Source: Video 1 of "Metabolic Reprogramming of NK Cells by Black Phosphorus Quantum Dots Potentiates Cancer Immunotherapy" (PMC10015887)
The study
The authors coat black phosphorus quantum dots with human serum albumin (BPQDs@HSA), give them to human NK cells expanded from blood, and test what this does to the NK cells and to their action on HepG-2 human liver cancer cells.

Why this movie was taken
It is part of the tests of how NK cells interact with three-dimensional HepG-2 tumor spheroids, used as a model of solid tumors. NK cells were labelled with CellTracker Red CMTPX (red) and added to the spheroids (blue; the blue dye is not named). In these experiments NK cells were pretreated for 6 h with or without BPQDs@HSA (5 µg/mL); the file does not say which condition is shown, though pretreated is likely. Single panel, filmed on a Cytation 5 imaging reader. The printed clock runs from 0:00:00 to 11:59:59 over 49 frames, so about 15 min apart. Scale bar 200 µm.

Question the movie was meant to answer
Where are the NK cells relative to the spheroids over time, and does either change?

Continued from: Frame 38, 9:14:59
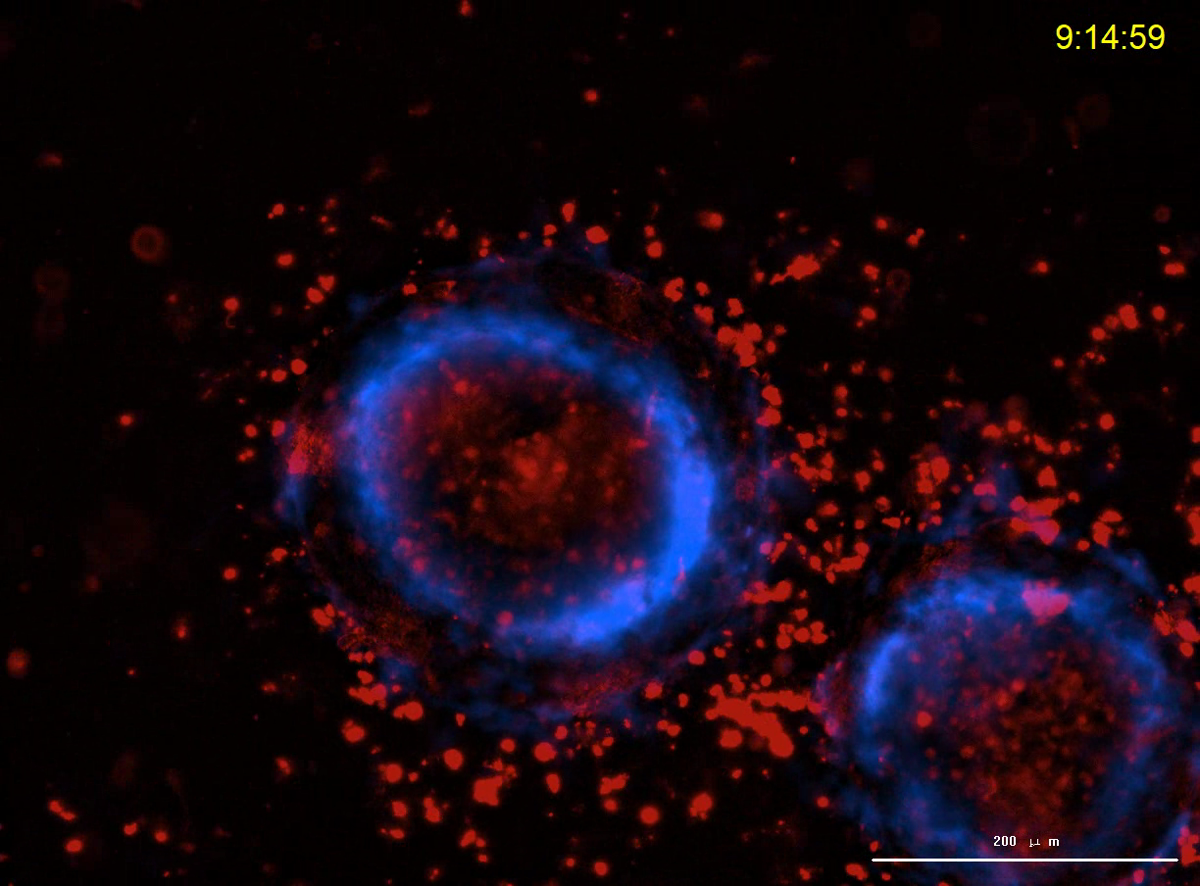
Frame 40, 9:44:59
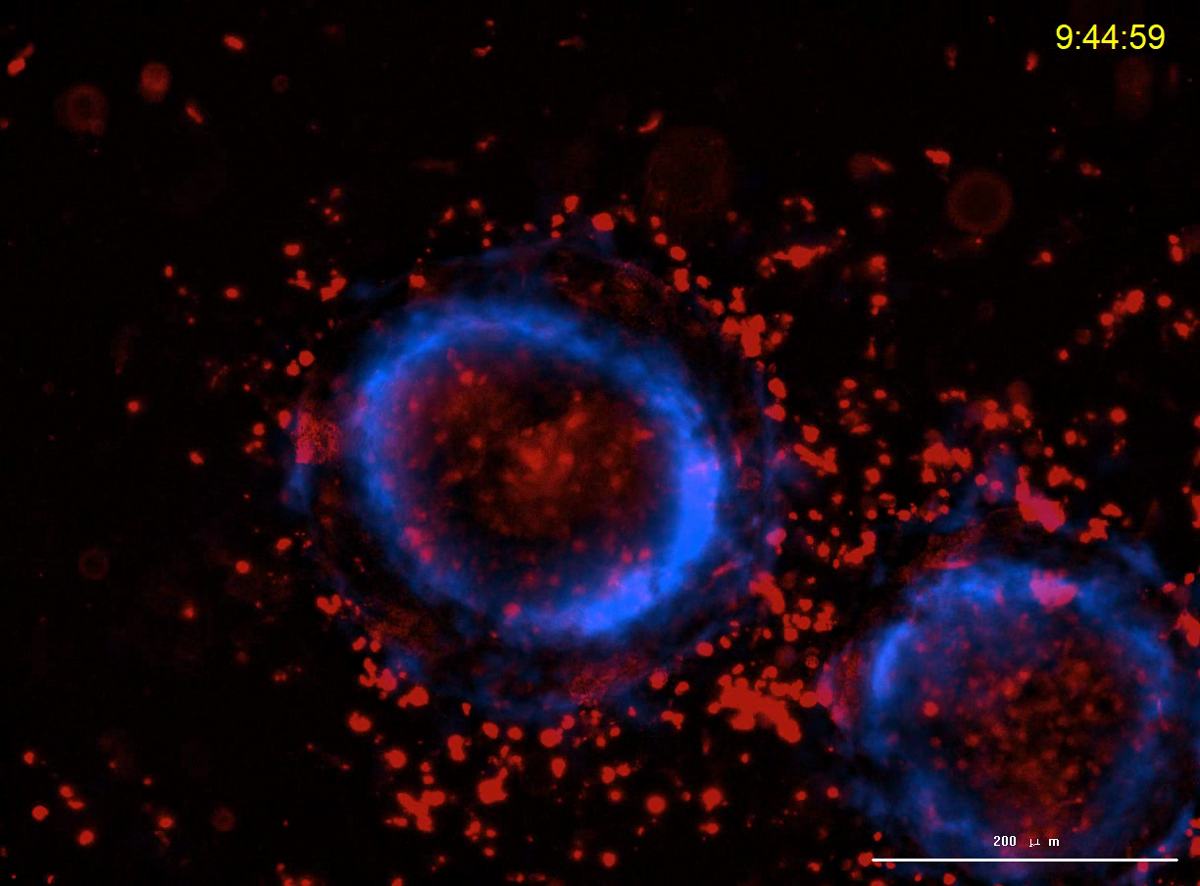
NK cells are rearranging their groups at the tumor edges more than adding to them: the number of separate objects near the tumors and the area they cover barely change. At the neighbour's tip base, the lumpy group of 9:15 draws out into a smoother, compact body about 45 µm long by 9:45 without gaining area. It overlaps the tumor dye, as expected if these cells grip loose HepG-2 material, though they could simply lie above it. The flank clump's band still reaches the neighbour at 9:30; by 9:45 it is a row of rounded cells still joined to a thicker main body. Cells probably pulled back or rounded up, so this bridge is no steady stream into the tumor.

Small groups along the larger spheroid's gap-facing margin also change shape while staying put, which fits crawling within an adhesive cluster. Beneath that spheroid, separate cells give way to a clump about 30 µm across by 9:45, and a grainy patch brightens in its loose lower layer.

Out-of-focus bodies reappear farther out, so NK cells still drift at other depths. Thin cells lie along both shells at 9:45, but the interior spots largely persist and neither tumor opens.

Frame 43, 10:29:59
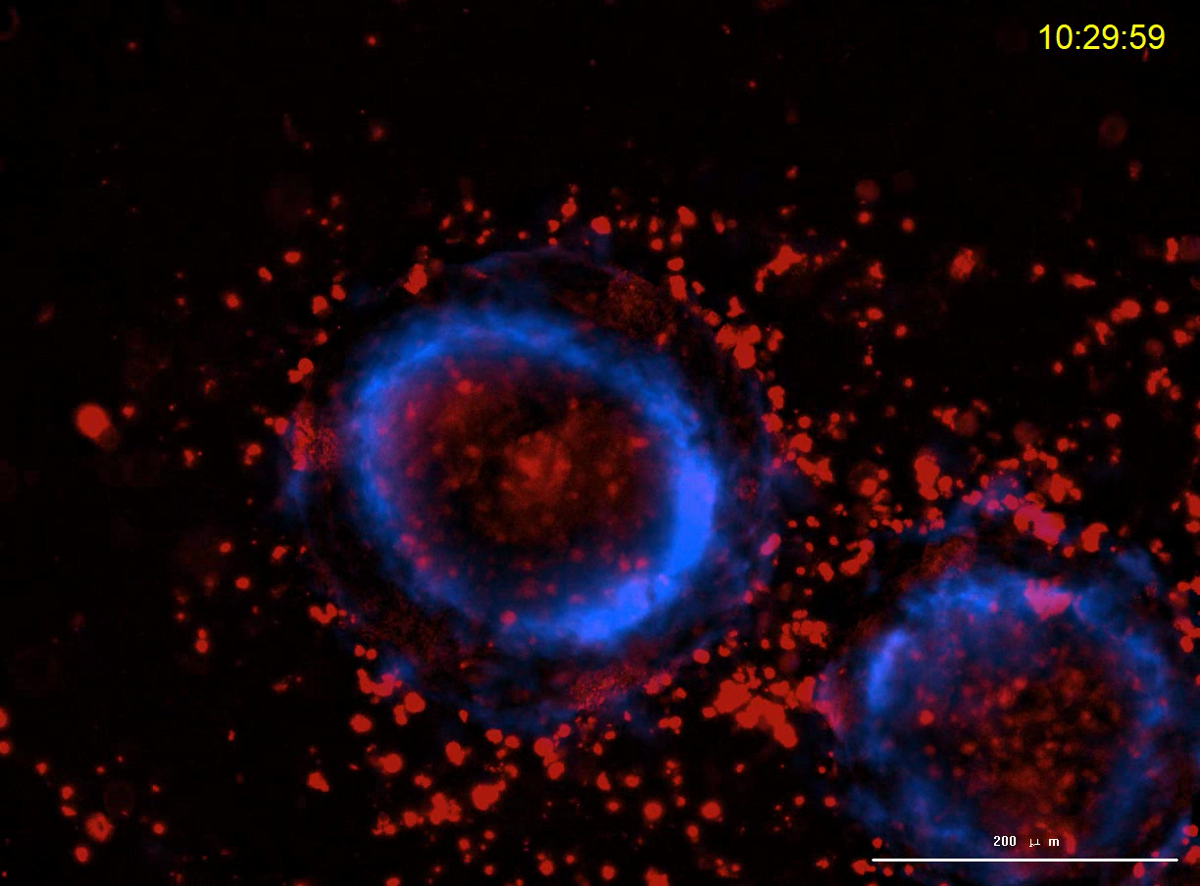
NK cells are packing more densely around the neighbour's loose tip, which seems to hold cells better than the open shell does. The compact body at its base stays put while cells and small groups collect beside it, and by 10:15 they partly surround the tip. Several overlap the tumor dye and remain there at 10:30. Just outside, a loose row draws into a compact clump by 10:00 and also lasts. This fits crawling cells slowed by integrin or receptor contacts with exposed HepG-2 material, plus NK-NK adhesion, though physical trapping could contribute.

The shells retain thin NK cells only briefly: those on both spheroids at 9:45 are gone by 10:00, and a long, thin profile over the neighbour appears only at 10:15. Large bodies farther out also come and go, as drifting clumps would.

The flank group keeps its main body, but its link toward the neighbour loosens at 10:00 and rejoins by 10:15, when the group spans about 90 µm again. Its outer cells therefore attach and detach within minutes to tens of minutes. The shell patch persists. Interior spots do not become more numerous, and both tumors remain intact.

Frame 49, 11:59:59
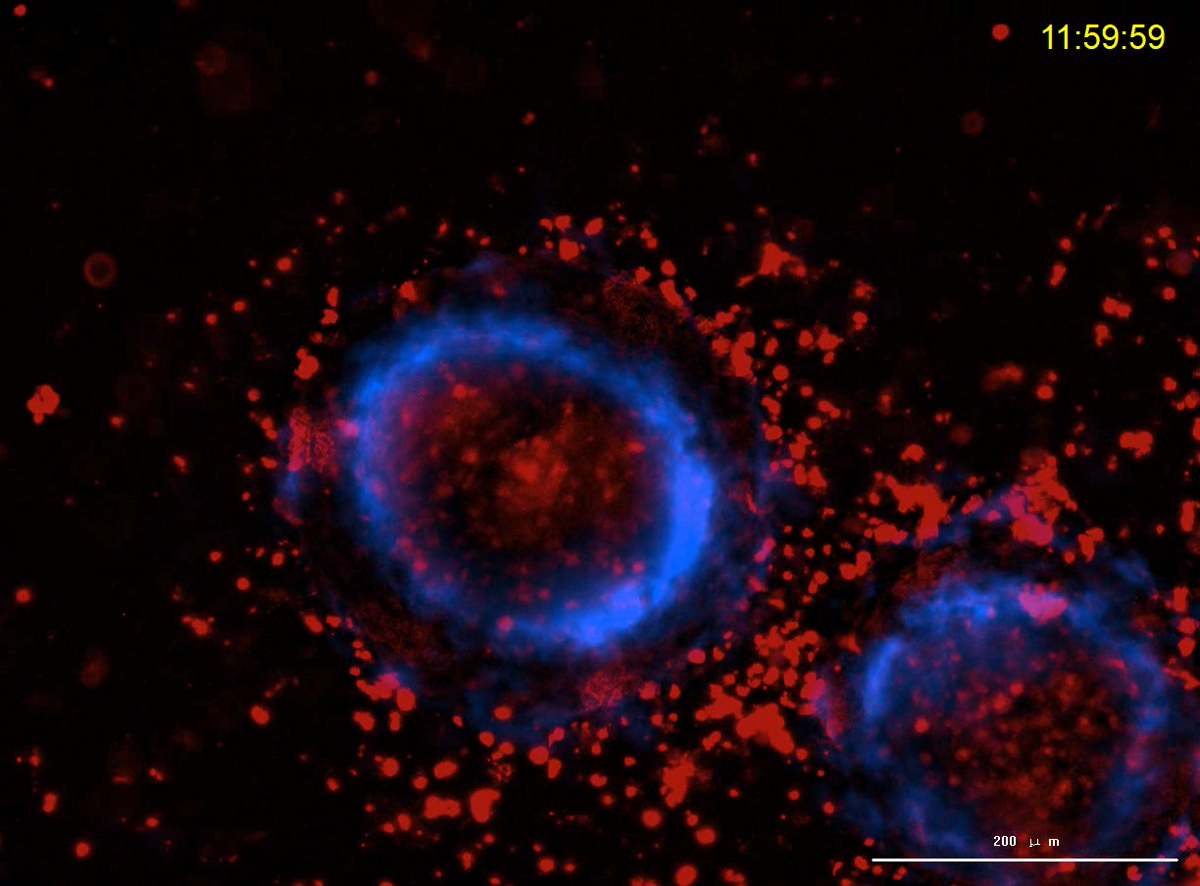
NK cells finish the movie as larger, still-changing clusters around largely intact tumor balls. Just outside the neighbour's loose tip, the compact clump stretches into a chain about 50 µm long by 11:00, then broadens into a branched group by 11:30 and stays. Cells straddling the tip merge into a group about 70 µm long by 11:00 and remain over its tumor material. Continued crawling within adhesive contacts probably drives both changes, with newly landed cells adding to them. The flank group is looser: its band toward the neighbour breaks up and re-forms, and by 12:00 many rounded cells lie separately beside its main body.

Large out-of-focus bodies pass at 11:45 and are gone by 12:00, so drifting clumps remain part of the supply. Thin cells still visit the shells briefly, while interior spots and the shell patch persist.

Over 12 hours tracker coverage within 50 µm of the tumors rises roughly tenfold, without clear deep invasion or breakdown. Separate objects stop multiplying near 6:00, so later growth is mainly in clusters. Both shells keep their outline, but the neighbour's dims by about a quarter; dye loss, bleaching, focus or damage could explain this. Without a death marker, killing of individual HepG-2 cells remains possible; without an untreated comparison, this movie cannot show an effect of BPQDs@HSA.

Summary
NK cells search by crawling, adhere through integrins and activating receptors, and kill touched targets with perforin and granzymes. Here they progressed from scattered cells to peripheral clusters around two HepG-2 spheroids. At 0:00 they were widely dispersed, although tracker signal already dotted both interiors and a patch on the neighbour's shell. From about 0:30, thin, probably crawling NK cells visited the shells briefly. By 3:00–4:30 cells collected in the gap and at the neighbour's loose tip, and grainy patches formed in the loose outer layers, including on the far side of the larger spheroid. Cells near the tumors also increasingly stayed put: the share of tracker-bright area kept over 15 minutes rose from about 25% in the first 90 minutes to nearly 80% at the end, as expected if contact or trapping arrests them. Large floating clumps passed from 2:00 onward; most drifted away, but the one at the neighbour's flank stayed from 6:15. From 8:00 to 12:00 NK groups stretched, split and merged at the margins. The main shells held, so clustering outpaced any detectable invasion or breakdown. In cervical carcinoma spheroids, too, most NK cells stayed at the periphery, few infiltrated, and 48 h was the chosen endpoint for killing (PMC4422268), so 12 hours may be too short.

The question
The movie answers this partly. NK location clearly changes: within 50 µm of the tumors, tracker coverage rises from about 1.5% to 15%, while beyond 100 µm it is about 1% or less at most sampled times, including the end. Separate objects near the tumors rise about fivefold by 6:00 and then level off, so later growth is mainly in clusters. The spheroids change less: both keep roughly their size and shape, and their shared shift of almost 30 µm is probably stage or plate drift. Their dye fades unevenly, by about a quarter in the neighbour's shell and 15% in the larger one's. Entry is unresolved because depth is flattened and interior signal was present from the start. Interior spots do not clearly increase; the larger spheroid's overall interior tracker signal rises about a quarter after 0:15, which could be haze from cells above or below. Killing is unresolved without a death marker. The condition is not stated. The paper's other spheroid movie, also without a stated condition, differs strongly: tracker fills the tumor mass from its first frame, and about 90% of the tumor dye is lost by 11:00, though its tracker signal fades too. This movie could therefore be either condition, and no BPQDs@HSA effect can be inferred from it.

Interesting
1. NK cells favour the gap, the neighbour's loose tip and the larger spheroid's underside, which end with about two to three times the coverage of its far side and top. The underside does not face the neighbour, so overlapping chemokine gradients alone explain this poorly; flow, a tilted well floor, trapping or exposed ligands could contribute. The asymmetry is clear; its cause is uncertain. Compare single and paired spheroids with inert beads, chemokine-receptor blockade and LFA-1 blockade.

2. The larger spheroid's loose fringe loses about 30% of its dye on the edge facing the neighbour but only about 10–20% elsewhere, while its main shell persists. Loosely attached HepG-2 cells may be lost or killed first where NK cells crowd. However, the shell's own dye falls most on the underside and not at the upper gap-facing side, so focus, tilt, bleaching or dye loss could look the same. Confidence is low. Add a death dye, confocal stacks and a spheroid without NK cells.

3. Interior tracker-channel spots precede filming, and about half of those present at 0:15 can be followed to 12:00 with only slow displacement, whereas spots in the gap at that time are lost within 90 minutes. They could be NK cells that entered early and lodged, or autofluorescent or dye-loaded tumor cells or debris. Their stability is fairly certain, their identity is not. Image spheroids before NK addition, then section and stain for CD45 or CD56.

